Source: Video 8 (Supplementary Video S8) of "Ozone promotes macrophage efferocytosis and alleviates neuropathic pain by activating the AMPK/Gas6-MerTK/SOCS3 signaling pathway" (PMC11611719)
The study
The authors test whether medical ozone changes nerve-injury pain in mice and, in culture, whether it affects how mouse bone marrow-derived macrophages (BMDMs) take up apoptotic cells (efferocytosis), and whether the kinase AMPK is involved.

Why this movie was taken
It is one of eight live-cell movies (S1-S8) sharing one legend. BMDMs were given LPS (1 μg/ml, 6 h) as an inflammation model, pretreated with the AMPK activator AICAR (300 μM) or the AMPK inhibitor Compound C (CC, 20 μM) for 15 min, then ozone (30 μg/ml, 4 h). Mouse neutrophils made apoptotic by UV and labelled with BCECF (green) were then added. This movie is printed "CC"; presumably LPS + CC + ozone, but the exact combination is not stated. Single panel: green over a grey image, apparently transmitted light, with a white arrow whose target is not explained. No clock, frame interval or scale bar is given.

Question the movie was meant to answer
Do BMDMs treated with the AMPK inhibitor take up the labelled apoptotic neutrophils or not?

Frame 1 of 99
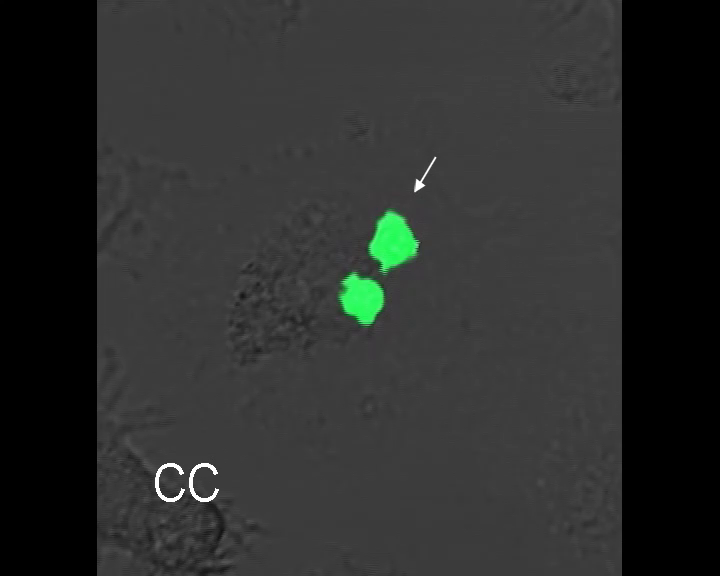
A bone marrow-derived macrophage, probably the granular, flattened cell at the centre, is meeting two apoptotic neutrophils. Macrophages normally recognise dying cells through exposed phosphatidylserine, using receptors such as MerTK directly or through bridging proteins. Rac-driven actin then builds a cup that closes around the corpse, and the resulting phagosome acidifies and fuses with lysosomes. AMPK, an energy sensor, supports this clearance in other work: knocking down AMPKα1 lowers basal uptake of apoptotic cells in macrophages (PMC4447456). A sister movie is printed "LPS+Ozone+CC", so "CC" alone here probably means the inhibitor without LPS or ozone. The macrophage would then be testing whether resting efferocytosis needs AMPK rather than whether ozone rescues it, though Compound C also acts independently of AMPK (PMC7059800).

At the start, both neutrophils hold BCECF strongly, which suggests their membranes still retain the dye. Their knobbly, tapered outlines fit apoptotic blebbing, although saturated signal hides internal detail. The nearer corpse lies against the granular part of the macrophage, while the other, closest to the arrow, sits slightly farther out. The macrophage's thin margin is hard to trace, so they may be beside it, bound on top or already partly enclosed; no engulfing cup is visible. Because BCECF dims in acid, their brightness argues against strong acidification but does not prove they are outside.

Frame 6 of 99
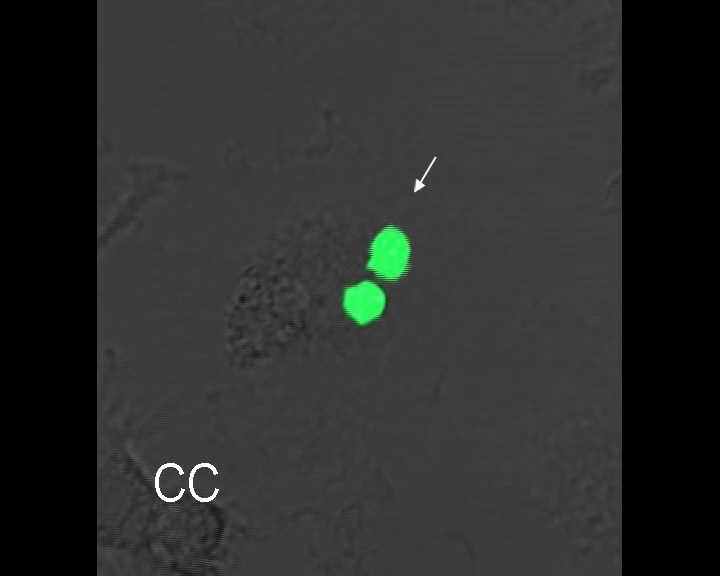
Both apoptotic neutrophils are changing shape while the macrophage's granular body stays almost in place, so the visible activity is in the corpses or at their contact with the macrophage. The inner neutrophil loses its knobs and becomes compact. The outer one draws in its side corner and tail, becomes a smoother oval and shifts toward its neighbour, nearly closing the gap.

The neutrophils' own cortical actomyosin could be pulling these projections in, since early apoptotic cells can stay contractile. The projections are pointed and withdraw, so residual motility now fits at least as well as the blebbing I suggested earlier. Alternatively, a thin macrophage cup could be pressing the corpses round and drawing the outer one inward, but I see no such membrane, and drift or rolling could also explain the shift.

BCECF stays saturated, so it reveals neither dye loss nor modest acidification. Uptake under Compound C is still unproven.

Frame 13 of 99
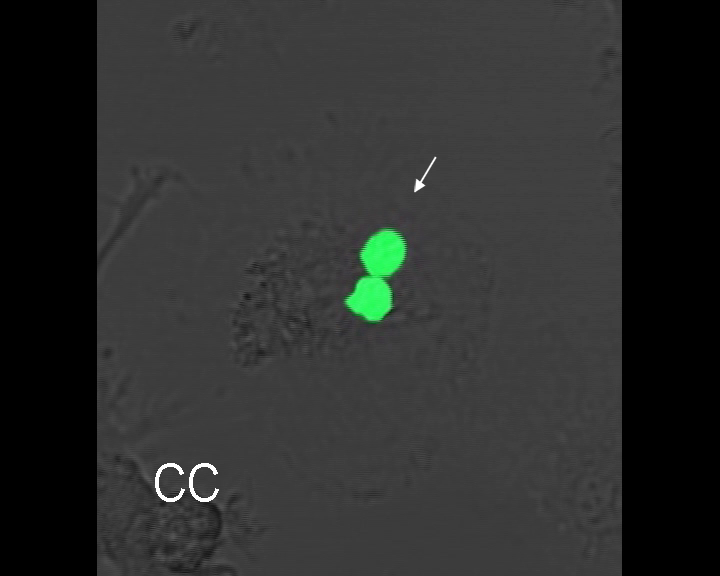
The two neutrophils have come together while the macrophage begins to carry the inner one. The granular body shifts about a tenth of a corpse diameter toward the pair, and the inner neutrophil's body moves with it by about the same amount, which suggests the two are coupled. The inner cell also re-forms a blunt point toward the granular body; the point lags behind as the body moves. A contractile tail on the neutrophil could look like this, and so could a small adhesion, but the macrophage is moving the same way, so the point is not good evidence that the macrophage is holding the cell back. Meanwhile the outer neutrophil loses its remaining corner and swings inward, against the granular body's motion, until the two touch. The inner cell's renewed point weakens the idea that a closing cup is pressing it round.

Faint granular cytoplasm and a possible curved margin now appear beyond both neutrophils, so the macrophage probably extends under or around them; my earlier placing of the outer one farther out may be wrong. The macrophage may have spread, but a focus change could also have revealed a thin lamella already there. Overlap is not internalisation, and saturated BCECF cannot settle it.

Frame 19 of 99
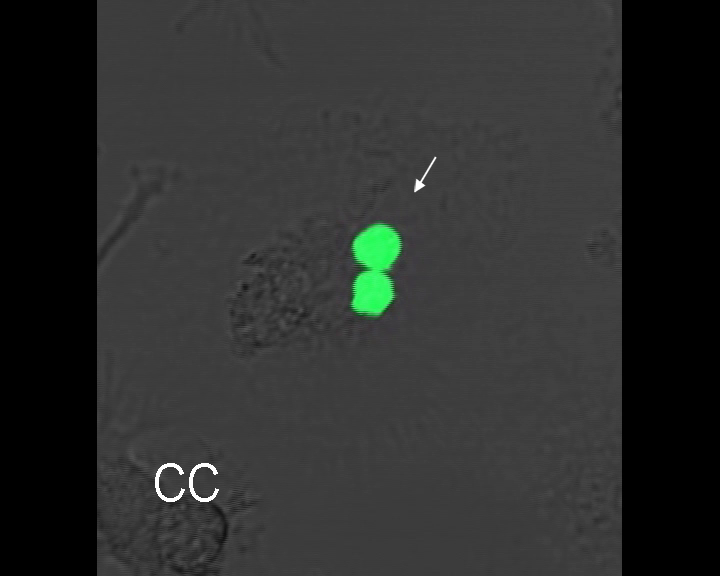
The macrophage carries both neutrophils with it: its granular body shifts toward the arrow side by about a fifth of a corpse diameter, and the pair moves the same way by nearly as much, while a neighbouring cell stays put. The corpses are therefore probably attached to this cell, and their moving as a pair need not mean that they stick to each other. The inner neutrophil also gives up the point I described at frame 13, which shortens gradually into a blunt corner as the cell rounds. Either the point was the neutrophil's own tail being pulled in by cortical actomyosin, or a weak adhesion there let go. The outer neutrophil rounds too, broadening toward the granular body, and the two stay in narrow contact.

The macrophage's thin periphery is probably reorganising. A faint curved fold appears just beyond the outer neutrophil and changes shape, while the possible margin on the pair's far side fades. Ruffling driven by Rac and actin would fit, and a neighbouring process stays about equally sharp, so focus drift is a less complete explanation. The fold does not close around either corpse, and BCECF stays saturated, so uptake remains unproven.

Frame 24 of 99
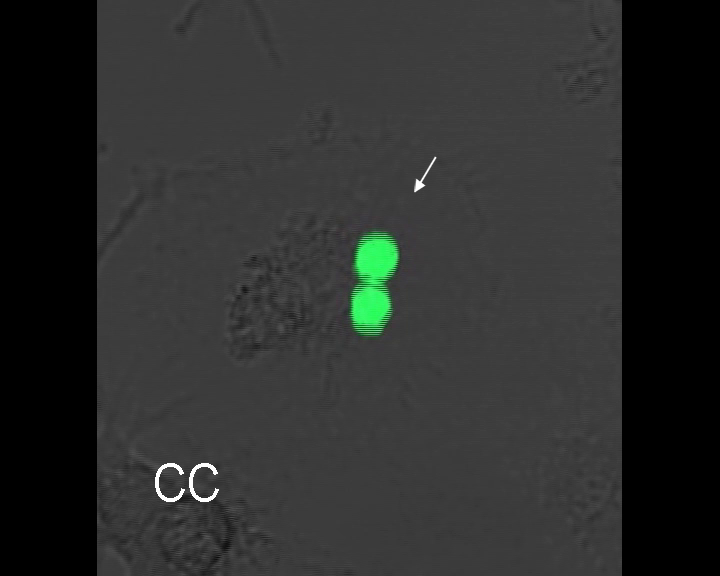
The macrophage carries both neutrophils, or lets them slide, alongside its granular body and away from the arrow-side margin. The pair moves slowly at first, then faster, with the inner neutrophil leading and both bodies staying rounded; their striped ends are motion between video fields, not stretching. The granular body moves the same way but only about a third as far, so most of the slide is relative to it. Actin flow beneath surface-bound corpses, or transport of enclosed ones, could drive this, but so could loose rolling.

The macrophage's thin edge becomes traceable as a broad arc well beyond the outer neutrophil, placing both corpses within its footprint and strengthening the doubt about my first placement of the outer one. The arc then flattens, perhaps by local retraction, though focus may contribute. The fold from frame 19 briefly becomes a small loop and fades, as a dorsal ruffle might, without enclosing a corpse. Granular cytoplasm also becomes visible closer to the outer neutrophil. BCECF remains saturated, so surface-bound and internalised corpses still cannot be told apart.

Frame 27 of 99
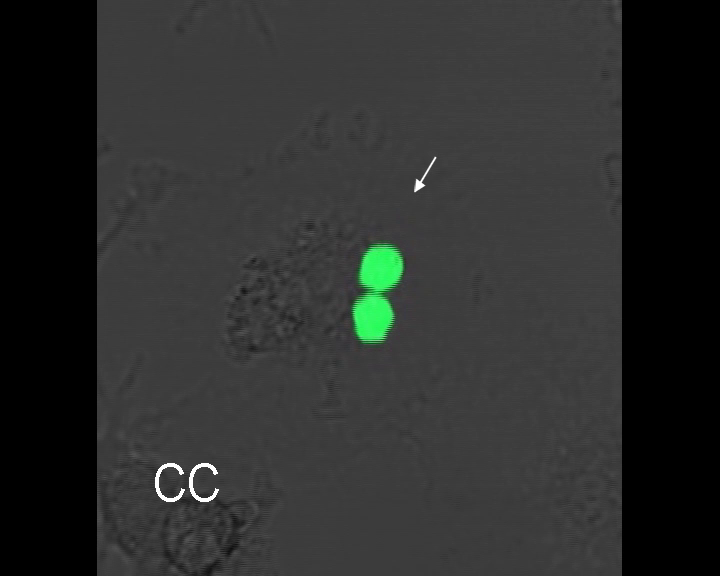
The macrophage slows the two neutrophils, or they meet resistance. The pair keeps sliding in the same direction, but its steps shrink to less than half their earlier size while the granular body stays nearly still. The bodies stay equally spaced, although their contact narrows to a thin neck. The outer neutrophil also swings slightly away from the granular body, which fits two corpses stuck together rather than sharing one tight phagosome.

The inner neutrophil's leading end becomes flatter and more angular as it slows. It may be pressing on macrophage membrane or cortex, or its own actomyosin may be reshaping it. No rim is visible there, so this is not evidence of a cup.

The macrophage's edge stays active: lobed folds form at its arrow-side margin, and the process beyond the inner neutrophil gains a crosswise end, probably from ruffling or local retraction. Under Compound C, membrane remodelling therefore seems to continue, but not visibly around the corpses. BCECF remains saturated, leaving uptake unresolved.

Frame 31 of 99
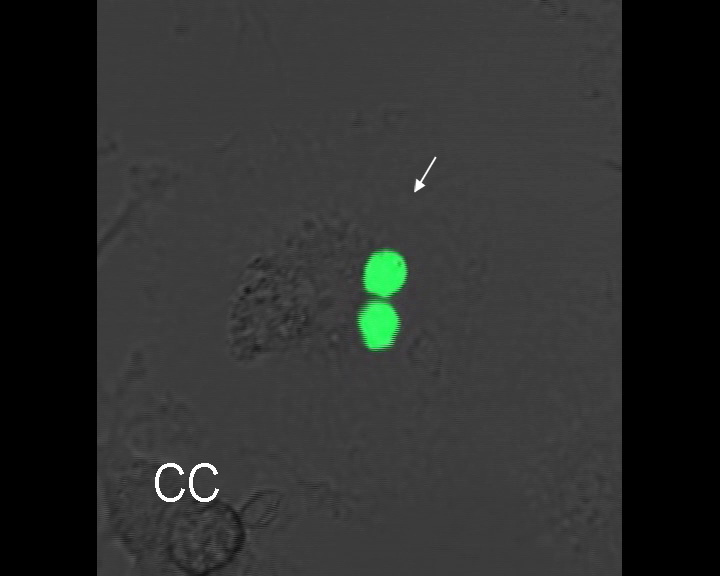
The macrophage now shifts slightly as a body and both neutrophils move with it, which suggests they are attached to it rather than rolling freely. Part of the pair's small step matches the sideways shift of the granular body; the rest continues their slow slide alongside it. A thin dark gap opens between the two corpses, so the bond between them that I proposed at frame 27 is probably weak, and each may be held by the macrophage separately.

The macrophage keeps remodelling its membrane. The arrow-side folds and the crosswise process fade, while a new fold travels inward from the far periphery and becomes a faint loop just beyond the inner neutrophil. That inward path fits an actin-driven ruffle swept back by retrograde flow. It does not touch or surround the corpse.

A small dark spot becomes clearer within the outer neutrophil, perhaps a vacuole or surface dent excluding BCECF. The rest stays saturated, so neither internalisation nor acidification is shown.

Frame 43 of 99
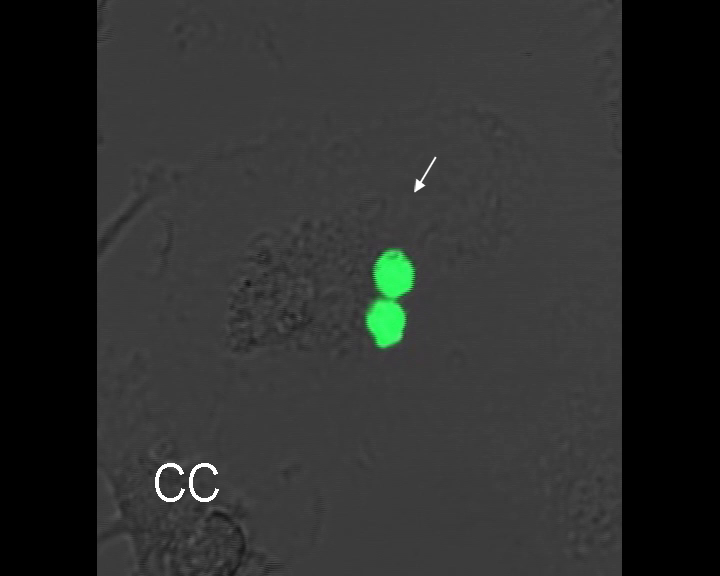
The macrophage stops sliding the neutrophils along its body, and its granular, probably organelle-rich cytoplasm becomes visible right up to them. The slide ends by about frame 35. The granular body and the pair then shift together toward the arrow side, strengthening the case that the corpses are held by this cell. Later the outer neutrophil swings away from the granular body, so it is not being steadily drawn inward.

The corpses separate slightly more before re-forming a narrow contact through a short point on the outer one, while a small knob forms at the inner one's free end. Residual neutrophil contractility or local adhesion could shape both.

The macrophage folds its membrane near the granular body, and its broad lamella reappears beyond the arrow, through spreading or a focus change. The outer corpse's dark spot becomes a curved mark at its arrow-side pole; it may be a surface fold in transmitted light rather than the BCECF exclusion I suggested. No cup or dimming appears, so uptake remains unresolved.

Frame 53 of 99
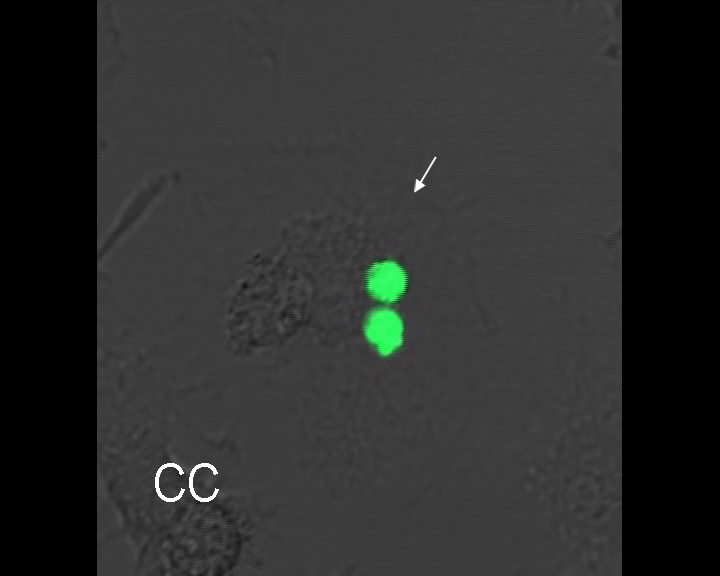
The macrophage pulls in its broad arrow-side lamella, and both neutrophils move with the retreating side of the cell. The pair is almost still at first. Then the lamella's arc sharpens and moves inward, and its far flank ends up closer to the corpses. Rac-driven protrusion has probably given way to retrograde flow or myosin contraction. This was more than a focus change, because the edge changed position as well as contrast. The neutrophils then shift away from the arrow, and the outer one swings back toward the granular body, undoing its earlier outward swing. The granular body first edges toward the pair and then draws back, and both corpses share that sideways retreat. Their movement along the flank, about a fifth of a corpse diameter, is their own, so flow in the cortex beneath them could be carrying them.

The outer neutrophil rounds up from an oval and its polar mark fades, while the contact with its neighbour thins to a gap. The inner neutrophil's knob becomes a distinct nipple, probably a bleb or contractile tail. A closing cup could round the outer corpse, but no rim is visible. BCECF stays mostly saturated, so uptake is still unproven.

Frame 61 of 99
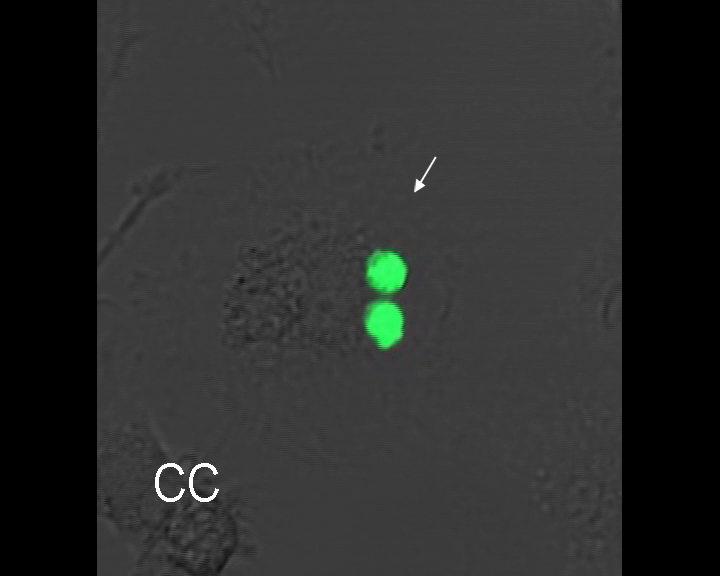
The macrophage throws up a cup-like ruffle on the flank of its granular body facing away from the arrow, well clear of both neutrophils. An open loop appears by frame 57, flattens, curls into a near-ring and is gone by frame 61. Rac- and PI3K-driven actin could raise such a dorsal ruffle or macropinocytic cup, and no persisting vesicle shows that it sealed. If Compound C is present, it has therefore not abolished this macrophage's ability to build curved membrane folds, though none visibly encloses a corpse.

The neutrophils stay nearly still meanwhile, then step abruptly toward the arrow side. The granular body moves the same way but less, and its texture spreads and loses contrast; cell shape may have changed, but a focus change probably contributes.

The inner neutrophil's nipple broadens into a blunt cone, consistent with bleb or tail retraction. Small dark marks appear on the outer one's rim facing the granular body, perhaps surface folds or local BCECF loss. The rest stays saturated, so uptake remains unproven.

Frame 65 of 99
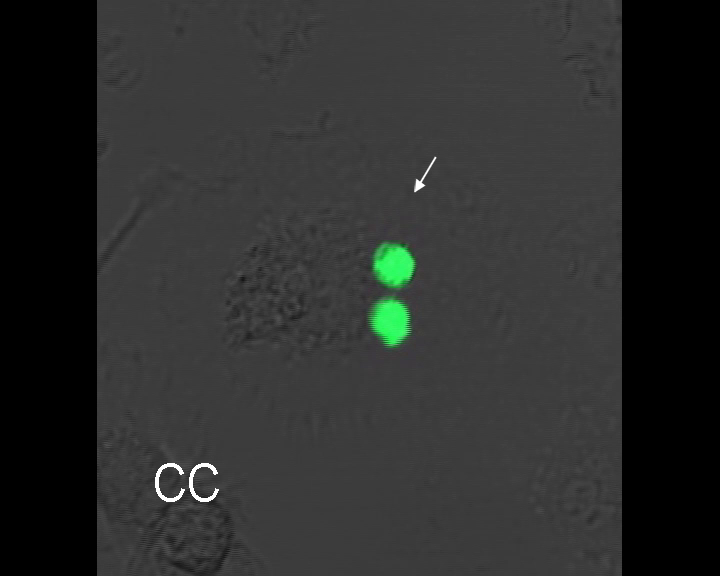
The macrophage still isn't drawing the neutrophils steadily inward: both shift away from its granular body and toward the arrow side, mostly by frame 63, then nearly stop. The granular body barely moves, so they are probably moved by tension or spreading in the peripheral cortex, or by loosening of their hold. This outward step argues against sustained retrograde transport toward the cell centre. The outer neutrophil moves farther, opening their thin contact into a gap, which again suggests separate attachments to the macrophage.

The outer corpse's dark marks merge into a clearer patch on its rim facing the granular body and arrow side. A lasting surface fold, vacuole or local BCECF exclusion could cause this, whereas whole-phagosome acidification should dim the corpse more broadly. The inner one keeps its pointed end.

The macrophage loses the arc beyond the pair, while a fold forms at its arrow-side margin and faint radial ribs appear on the opposite side, perhaps actin-rich lamella. Sharpness also changes in other cells, so focus contributes. No cup is visible, and uptake remains unproven.

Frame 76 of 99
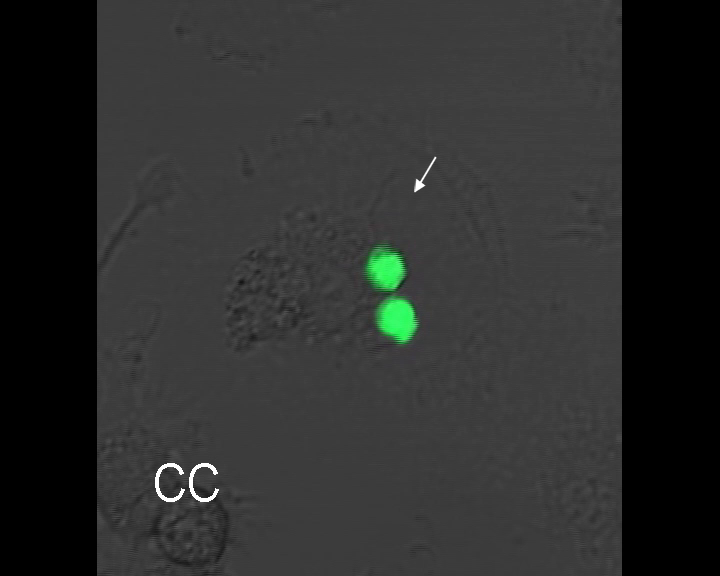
The macrophage now moves its two neutrophils in opposite directions, supporting separate attachments. The inner one edges away from the granular body early and then nearly stops. The outer one holds still until about frame 69, then moves inward, faster at the end, closing part of the gap. Local cortical flow or a shortening tether could pull it, but it only reverses its recent outward step, so this isn't yet committed transport toward lysosomes.

The outer neutrophil also starts to lose BCECF signal, mostly from about frame 74: its total falls by about 15% while the inner one's falls by about 4%. The loss begins around its dim patch and its footprint shrinks. Acidification, dye leakage, rotation or a change in height could each do this. A dark sliver grows along its far edge over the same few frames, so it is probably a refractile boundary, either the corpse's own or closely applied macrophage membrane, rather than a motion offset. The inner neutrophil's point swings to face away from the granular body, sharpens to a nipple, then broadens, so the corpse is rotating, or its tail or bleb is re-forming.

The macrophage's broad lamella reappears as nested arcs, probably through renewed spreading, though focus may contribute. A thin fold now runs toward the outer corpse and ends close to it, without wrapping it. Uptake remains unproven.

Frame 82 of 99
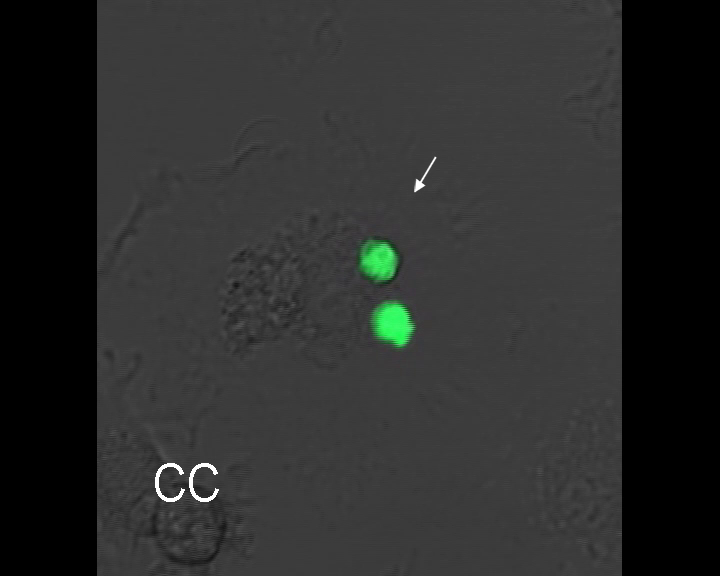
The outer neutrophil keeps losing BCECF signal, now visibly, while its neighbour stays largely saturated. Its total falls by another fifth between frames 76 and 81, against about 4% for the inner one, and internal texture shows through. Because the loss is so much stronger in one corpse, bleaching is unlikely to explain it, and a whole-field focus change is unlikely because the inner corpse and a distant cell keep their contrast. Acidification inside a sealed phagosome would fit, but so would dye leakage as its membrane fails, acidification of its own cytoplasm, or rotation or a change in this corpse's height.

The corpse's dark rim deepens and spreads around much of its edge together with the dimming. A corpse that rises, sinks or turns could change both at once, and macrophage membrane closing against it could too.

The two separate mainly along the macrophage's flank, while their small sideways step is close to the granular body's. The fold near the outer corpse shortens and fades as it moves that way, so it may have acted as a tether. The lamella's nested arcs give way to faint radial ribs, probably through retraction or ruffling. Uptake of the outer neutrophil is possible but unproven.

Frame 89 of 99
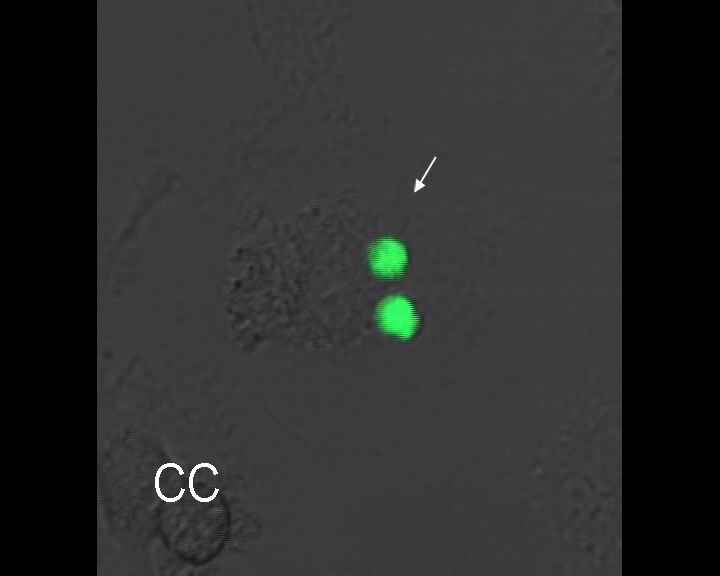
The outer neutrophil regains part of its BCECF signal, which weakens the idea that it is acidifying in a sealed phagosome. It recovers a little over half of what it lost since frame 76, but ends well below its level at frame 73. Its dim patch on the side facing the granular body fills in gradually and its dark rim fades without disappearing, while the inner corpse stays mostly saturated. Leaked dye would not return, and a maturing phagosome normally stays acidic, so rotation or a change in the corpse's height more likely explains the reversible part. The part that does not return could still be slow dye loss or acidification.

The macrophage's granular cytoplasm now appears right up to both corpses, while its arrow-side folds and the loop beside the granular body fade. Spreading or ruffle collapse may contribute, but contrast also softens in other cells, so some of this is probably focus.

The neutrophils draw slightly closer without touching: the inner one slides toward its neighbour, pointed end still facing outward, while the outer one moves outward. About half of the outer one's step, and all of the inner one's outward part, is shared with the granular body, so the macrophage is again shifting with its corpses. They still look peripherally held, with no cup or inward transport visible.

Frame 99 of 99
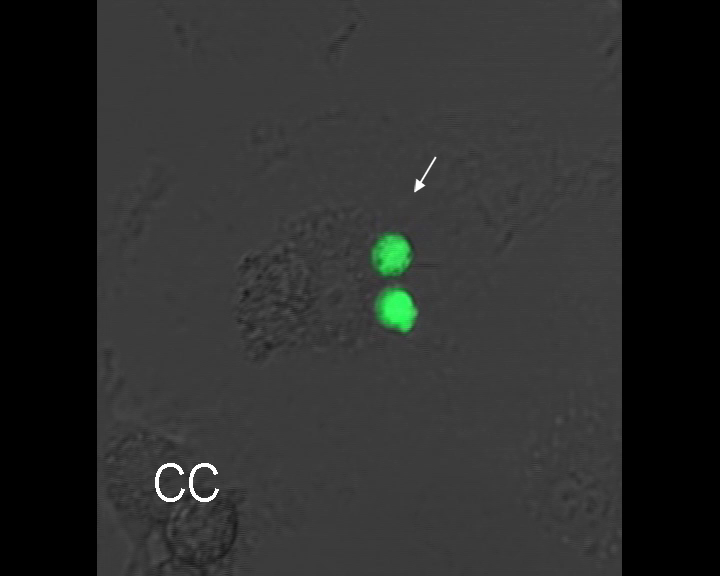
The macrophage ends the movie still holding both apoptotic neutrophils near its periphery, with no visible engulfment. The outer neutrophil first moves toward the inner one, then both travel together toward the arrow side, nearly touching. Meanwhile the whole granular body advances toward them by about a quarter of a corpse diameter and slides away from the arrow, opposite to the pair's travel. The gap to the cell's granular body therefore narrows because the macrophage moves, not because it draws the corpses in.

The outer neutrophil becomes mottled again and slowly loses signal, ending with about half the BCECF total it had at frame 1. Vacuoles, surface folds or uneven dye retention could explain the small dark patches; sealed acidification need not. The inner one is still bright but not unchanged: its total is down by about a quarter since the start, and its point becomes lobed, probably through blebbing or residual contractility.

Lobed folds cross the macrophage's arrow-side margin, suggesting that actin remodelling continues, though neither corpse is wrapped. A faint ring inside the macrophage, perhaps a vacuole or nucleolus, contains no visible BCECF.

The movie therefore shows prolonged association without demonstrated uptake. That fits impaired efferocytosis under Compound C, but one macrophage without depth information cannot establish AMPK's role or exclude earlier internalisation.

